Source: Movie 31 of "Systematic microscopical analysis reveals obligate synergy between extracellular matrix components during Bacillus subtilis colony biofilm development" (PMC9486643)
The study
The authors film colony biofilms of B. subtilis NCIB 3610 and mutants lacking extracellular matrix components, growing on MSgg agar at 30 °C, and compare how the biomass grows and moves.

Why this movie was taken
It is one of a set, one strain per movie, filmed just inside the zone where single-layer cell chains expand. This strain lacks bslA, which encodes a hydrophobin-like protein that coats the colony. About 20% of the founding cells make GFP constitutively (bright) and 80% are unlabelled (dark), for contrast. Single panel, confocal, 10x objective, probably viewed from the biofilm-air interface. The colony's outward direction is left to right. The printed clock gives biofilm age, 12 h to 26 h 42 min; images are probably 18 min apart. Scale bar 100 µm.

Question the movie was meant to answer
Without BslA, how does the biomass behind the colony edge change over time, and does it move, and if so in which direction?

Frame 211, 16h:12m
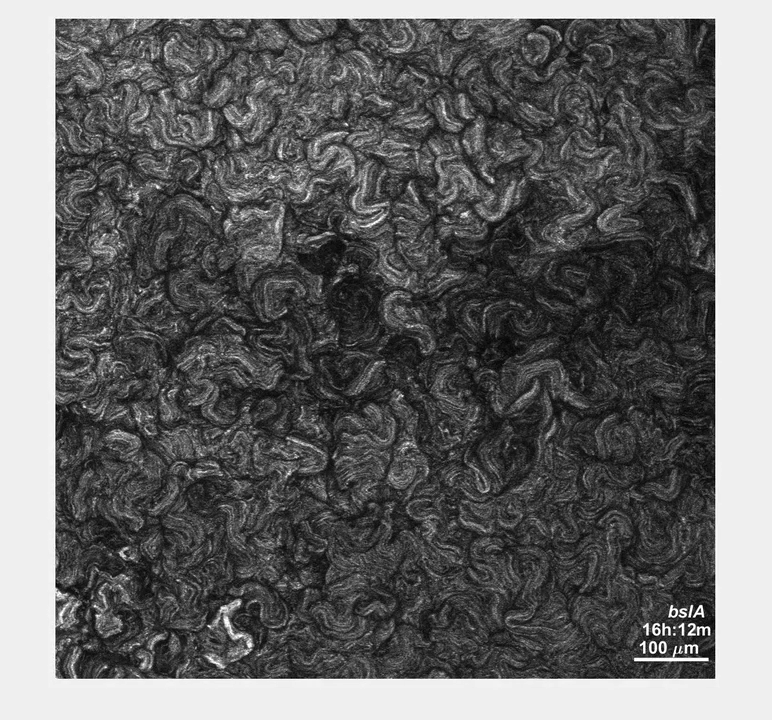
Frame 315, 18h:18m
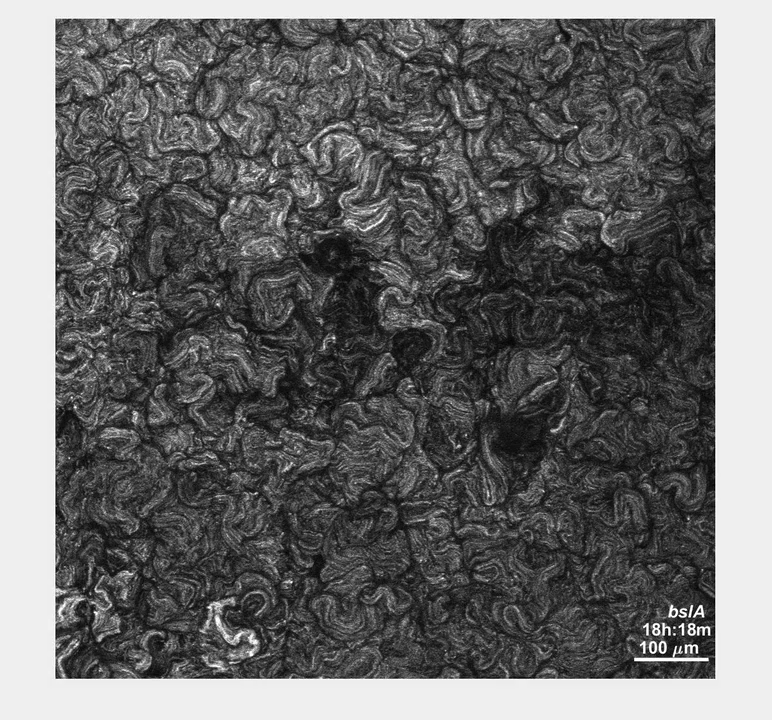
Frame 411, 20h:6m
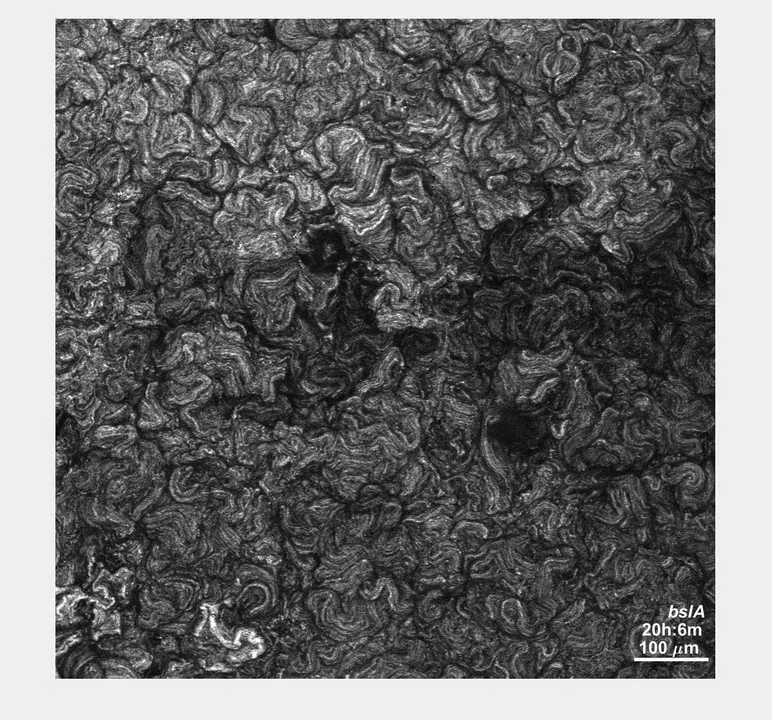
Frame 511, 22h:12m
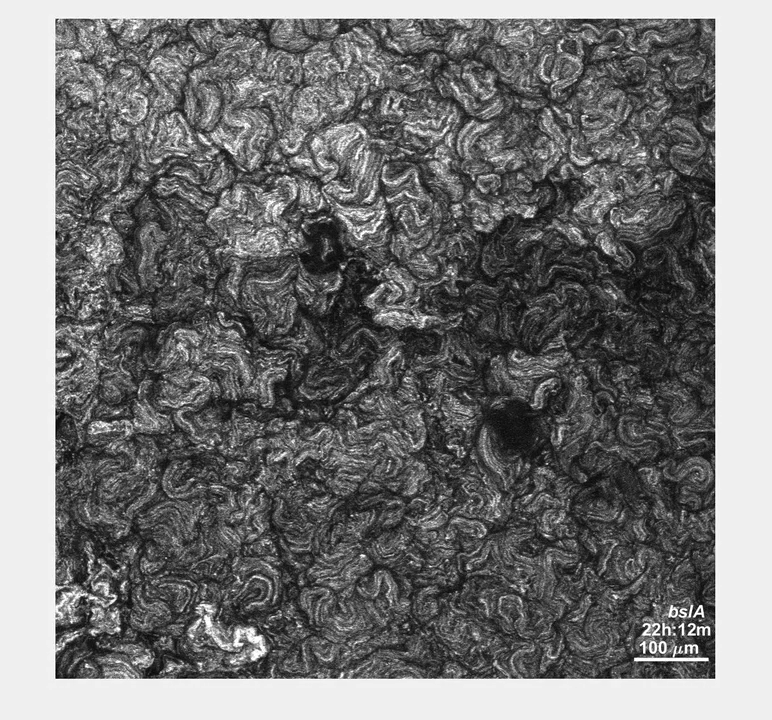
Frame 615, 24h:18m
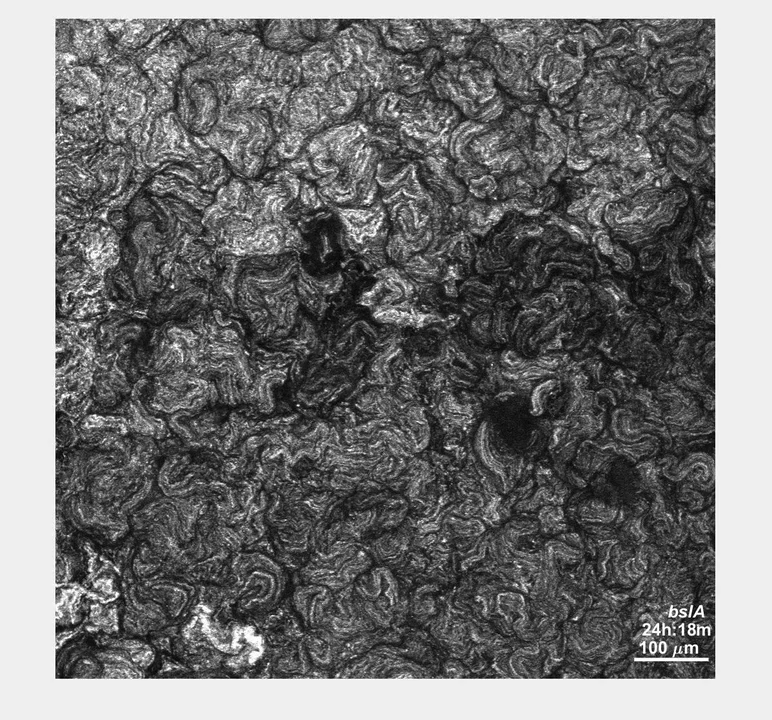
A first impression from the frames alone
Interior biomass creeps toward the colony centre long after outward motion ends. Seen: as measured in the notes, the interior moves inward at about 2-2.5 µm per hour from about 16 h to the end, first opposite to the edgeward side and then nearly alone, with folds intact. Differential separation continues at about 4 µm per two hours after 20 h, so simple stage drift is not enough. Inference: after the edge side stalls, the near-constant speed over ten hours suggests a sustained pull, for example from interior folding or thickening, more than a push from growth that should decline with crowding. A slow change of magnification or tilt during imaging could mimic separation.

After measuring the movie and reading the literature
BslA-less biofilm interior creeps inward for hours
In one field of a B. subtilis biofilm lacking its BslA coat, tissue on the colony-centre side kept creeping inward, relative to tissue nearer the edge, for over six hours after the edge side stopped moving outward; it looks like a weaker version of a reversal the authors described only for the underside, and its cause is untested.

What cannot be decided comes first. No fixed marker lies in the field, so the absolute inward speed is uncertain, and nothing here measures height or force, so the cause is untested.

What is seen is how tissue behind the edge of a bslA biofilm deforms. It moves outward, then turns back in order from the inside: the four quarters of the field turn at 14.7, 17.4, 18.9 and 20.1 h. After 20 h the edge side is nearly still, while the inner quarter moves at -2.0 to -2.5 µm/h and separates from the outer quarter at 1.5-2.0 µm/h. It is the more inward of the two in 22 of 22 intervals, and 45 of 45 inner patches agree. Folds stay trackable throughout.

This is deformation, not zoom: the field lengthens radially and shortens sideways, and synthetic stretches of that size are recovered correctly. Against a firm absolute speed, an epsH field drifted as a whole by up to 9 µm over the same hours.

The best support is the other bslA movie, mmc26, which has the channels described for the agar face. Its quarters turn at 15.0, 16.8, 18.6 and 21.0 h, with about three times the inner retreat. Neither of two epsH movies shows the sequence. So the reversal appears in 2 of 2 bslA movies tracked, one field each. The persistence does not fully repeat: late in mmc26 the inner tissue stops stretching and moves almost uniformly.

The paper describes the agar-side reversal in words, for wild type and bslA, and says mutants show no coordinated translation at the air side. The main movie, inferred to be air-side, disagrees with that statement, but at a speed about 25 times below the wild-type flow it plots, so it is easily missed by eye. Figs 1, 5, 6 and 7 do not plot it.

Pull or push? The first reader preferred a pull. The inner-first order fits one. But sideways shortening is as strong in the outer half, which does not stretch, as in the inner half, which does; and the inner half still gains area (+0.35 %/h [0.10, 0.63]), as growth would produce. I rate pull and push about equal, 40% each.

The nearest published mechanism opened is for chaining B. subtilis, where simulated stress slows a central region and sends it inward. What remains new is narrow: one field, probably air-side, joins a reversal known from the other face, now with numbers. More bslA air-side fields with beads in the agar, and side views, would settle both generality and cause.

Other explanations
1. Residual growth braced against a stalled outer side pushes the interior inward (about 40%). For: divergent flow at 16-18 h at about 1.7 %/h radially; after 20 h the inner half still gains projected area, +0.351 %/h [0.096, 0.634], the outer half does not, -0.086 [-0.301, 0.139]. Against: growth alone does not predict sideways shortening or inner-first reversal. Thinning under tension would also gain projected area, so this does not decide.

2. Stage drift (under 5% as the whole cause): cannot stretch one field, but may supply part of the absolute speed.

3. Zoom or isotropic scale change (under 3%): opposite strain signs, synthetic test.

4. Tilt, curvature or layer swapping in the maximum projection (about 7%). For: tissue probably thickens. Against: folds stay matched at 0.94-0.95; 45 of 45 inner patches agree; epsH does not show it.

5. Agar swelling or drying (about 5%): epsH fields shorten slightly (-0.07 to -0.08 %/h), but their chambers differ.

6. Local domain rearrangement: explains patchiness, not agreement of the whole inner quarter.

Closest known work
Nearest: PMC9486643 (opened, source). Same mutant and same inner-first reversal, at the agar face. Left as new: the numbers, and that one field inferred to be air-side shows it too, against the text.

PMC6533293 (passages read): chaining B. subtilis. Its simulations have stress slowing the central region, which then migrates inward, with inward-propagating buckling. Same: chains, stress-driven inward motion. Differs: smaller growing colonies, buckling rather than long tissue-scale creep; no bslA mutant in the passages read.

PMC7823598 (opened, searched for inward, contract, pull, retract: no match). PMC12934947 (opened, searched for inward, contract, retract, bslA: no match).

Abstract openings only: PMC3248392, Proteus swimmers streaming inward; PMC8579398, E. coli biofilm buckling; PMC9802340, Serratia traction forces.

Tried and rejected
- Co-located sideways shortening as proof of a pull: came out against it.
- The reader's argument that constancy favours pull: weak; total separation fell about six-fold between 16-18 h and 20-22 h (11.2 to 1.9 µm/h). Only the innermost part is near-constant.
- Subtracting drift using jitter shared with epsH movies: not correlated (-0.18, 0.17).
- Zoom change: rejected.
- epsH as a perfectly still control: it is not. Its air-side field also separates early (+2.1 µm/h at 12-14 h), has a tiny inner-half stretch later (+0.043 %/h) and drifts.
- mmc26 late: inner separation ends, flow becomes nearly uniform; one count there ('0 of 36' relative to the outer half) comes from a missing value; a check gives 92%.
- mmc20 as wild-type control: not one. First control run returned nothing, rerun.

